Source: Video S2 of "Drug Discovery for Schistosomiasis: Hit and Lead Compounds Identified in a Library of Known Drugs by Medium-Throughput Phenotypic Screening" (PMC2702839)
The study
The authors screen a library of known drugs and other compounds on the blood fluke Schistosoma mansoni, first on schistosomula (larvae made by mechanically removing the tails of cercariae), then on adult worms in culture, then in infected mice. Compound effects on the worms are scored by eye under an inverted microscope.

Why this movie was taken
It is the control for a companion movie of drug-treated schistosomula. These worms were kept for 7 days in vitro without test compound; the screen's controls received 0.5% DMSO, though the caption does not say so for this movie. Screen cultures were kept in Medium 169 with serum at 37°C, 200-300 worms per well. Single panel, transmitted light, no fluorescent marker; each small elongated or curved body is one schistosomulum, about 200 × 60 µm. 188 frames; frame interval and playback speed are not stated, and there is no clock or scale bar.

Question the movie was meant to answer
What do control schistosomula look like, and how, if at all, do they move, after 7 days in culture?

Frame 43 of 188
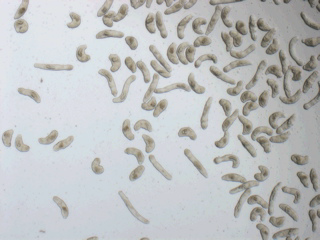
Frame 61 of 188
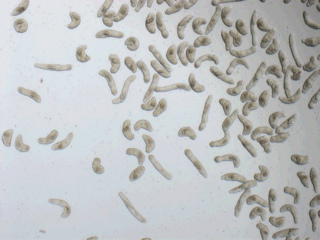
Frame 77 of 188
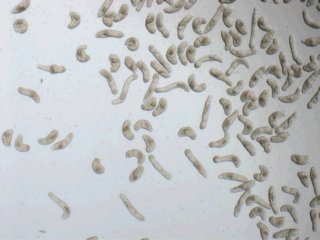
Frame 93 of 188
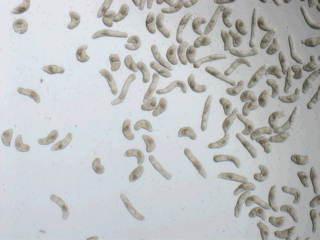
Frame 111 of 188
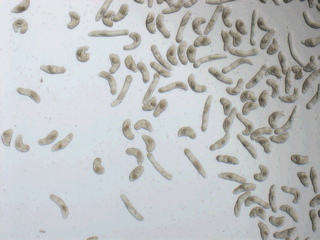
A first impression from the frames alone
A long-lived tip-to-tip junction that bears tension and then releases. The frames show the hooked lower worm and its neighbour meeting at a narrow neck by about frame 43. The neck persists while the lower worm lengthens, bends and straightens, and the two are apart by frame 171. Afterwards the neighbour's drawn-out end is blunt, so both ends were probably under tension. Simple overlap would not readily explain a neck that follows the changing shapes and then recoils. Schistosomula have an oral and a ventral sucker, so inference favours a sucker grip; sticky surface material is the alternative. Gripping another larva could show that attachment works in worms that make no headway on plastic.

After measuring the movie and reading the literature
Two larvae touch end to end, then part
In one pair of young blood flukes, the ends stayed in contact for about 137 frames of a 188-frame clip, but the thin neck between them is largely an effect of uneven shading and no spring-back of the upper worm was seen when they parted, so a grip under tension is not shown.

The test that the tension claim most needs, recoil at release, came out against it for the upper worm. Focus steps, sucker labelling, force and a chance-contact distribution could not be tested or were not done. Everything below concerns one pair and one release in one control movie.

Schistosomula in culture extend, shorten and bend but hardly travel, so in a crowded well ends often meet. Here two worms at the lower edge of the dense group form one object in frames 1-5 and again from 31 to 167, and part at 167-168. The start depends on the threshold: at a low one they are joined almost from the beginning. Drift is negligible.

The thin neck is largely lighting. Every worm has a dark left rim and a pale right half. When the neck looks most striking, its width doubles from about 2.5 to about 5 px once the pale half is included, and the blunt pale tip of the lower worm lies beside the dark strand. A moderate real waist remains later.

At release the upper tail's rim stays within one 0.23 px step at six heights, and its tip is afterwards no shorter than when it was free before contact. An axial recoil under about 0.5 px could be missed. The lower tip was already creeping sideways; it speeded up briefly to 0.36 px per frame and stopped within about four frames. The gut spots had begun to approach before release. This fits a worm straightening and sliding off, though a small elastic return is not excluded.

Two measurements speak for some adhesion. From frame 85 to 121 the upper tail shifts about 2 px with contact closed, and the gut spots move 3.8 px apart while contact lasts. Which worm leads cannot be told, and growth in worm length could keep the ends together. In the one other movie, with imipramine, one pair also stays end to end or nearly so in the sampled frames throughout, with slight gaps at some; neighbours touch and part repeatedly.

A sucker grip is weaker. The lower worm's contact end looks like its tail, judged by eye. Its ventral sucker, or the upper worm's suckers, remain possible.

The paper presents the movie only as normal movement, and Figure 2 adds nothing on contacts. The nearest paper opened, PMC3409125, already says these larvae move without translocating and sets touching ones aside. What is left is the description of one contact. I judge it ordinary, perhaps slightly sticky; the cause is untested.

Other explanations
(1) Load-bearing sticky tegument, mucus or debris, about 20%. For: contact through tail movement and growing spot distance in this pair; one imipramine pair whose ends stay close as both worms extend, shorten and swing. Against: no strand seen after release, no upper recoil; in the imipramine pair slight gaps are visible at frames 38, 44 and about 87-92, so pushing and self-extension could account for the following. (2) Sucker grip under tension, about 10%. For: same co-movement; the larvae have oral and ventral suckers (established knowledge). Against: no upper recoil; the lower worm's contact end is the end nearer its gut pigment, opposite the rounded, constricting and probably head end (judged by eye), so its oral sucker is unlikely. Its ventral sucker and the upper worm's suckers are not excluded. No test of suckers is possible here. In the imipramine pair the joined ends lie away from the gut pigment and may be heads (by eye), so the oral-sucker argument does not carry over to that pair. (3) Overlap at different heights as the whole account, about 5%. For: the pale lower tip lies beside the dark rim at frames 43-54. Against: tips meet end to end later. Not settled without focus steps.

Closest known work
Nearest opened: PMC3409125 (passages): schistosomula move but tend not to translocate on the well bottom, and touching larvae are left out of the analysis. Same stage and setting, and it makes long neighbour contacts unsurprising; it does not describe how contacts persist or end. PMC7752906 (passages): touching and overlapping somules treated as a segmentation problem; no adhesion. PMC7117656 (passages): young worms in the portal vein attach to vessels by the ventral sucker or wedge themselves; later stage and a vessel wall, not another larva. PMC6078403 (passages): sucker innervation; no larva-to-larva grip in passages returned. Left as new: only a frame-by-frame description of one contact and its release. Searches showed no title or opening on larvae gripping each other, which does not prove absence.

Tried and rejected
Patch tracking of the upper tip across release gave a false 1 px movement toward the lower worm because the window included that worm's tip; fixed-row rim positions and separated contours replaced it. The lower-tip speeds still come from that patch method. Patch tracking of the imipramine tips slipped along the bodies, spacing growing from 7 to 15 px, so that pair is described from frames and contours only. Row-wise neck widths before contact are meaningless because the worms lie side by side. The automatic neck position sometimes jumped onto the lower body (e.g. frames 102, 127, 164), so it was not used. Automatic head-tail placement failed because the worms merged; orientation is by eye. Contacts were not counted and no chance-duration distribution was computed. The imipramine worms move more (10-frame mask change 0.474 against 0.175), as the paper states.

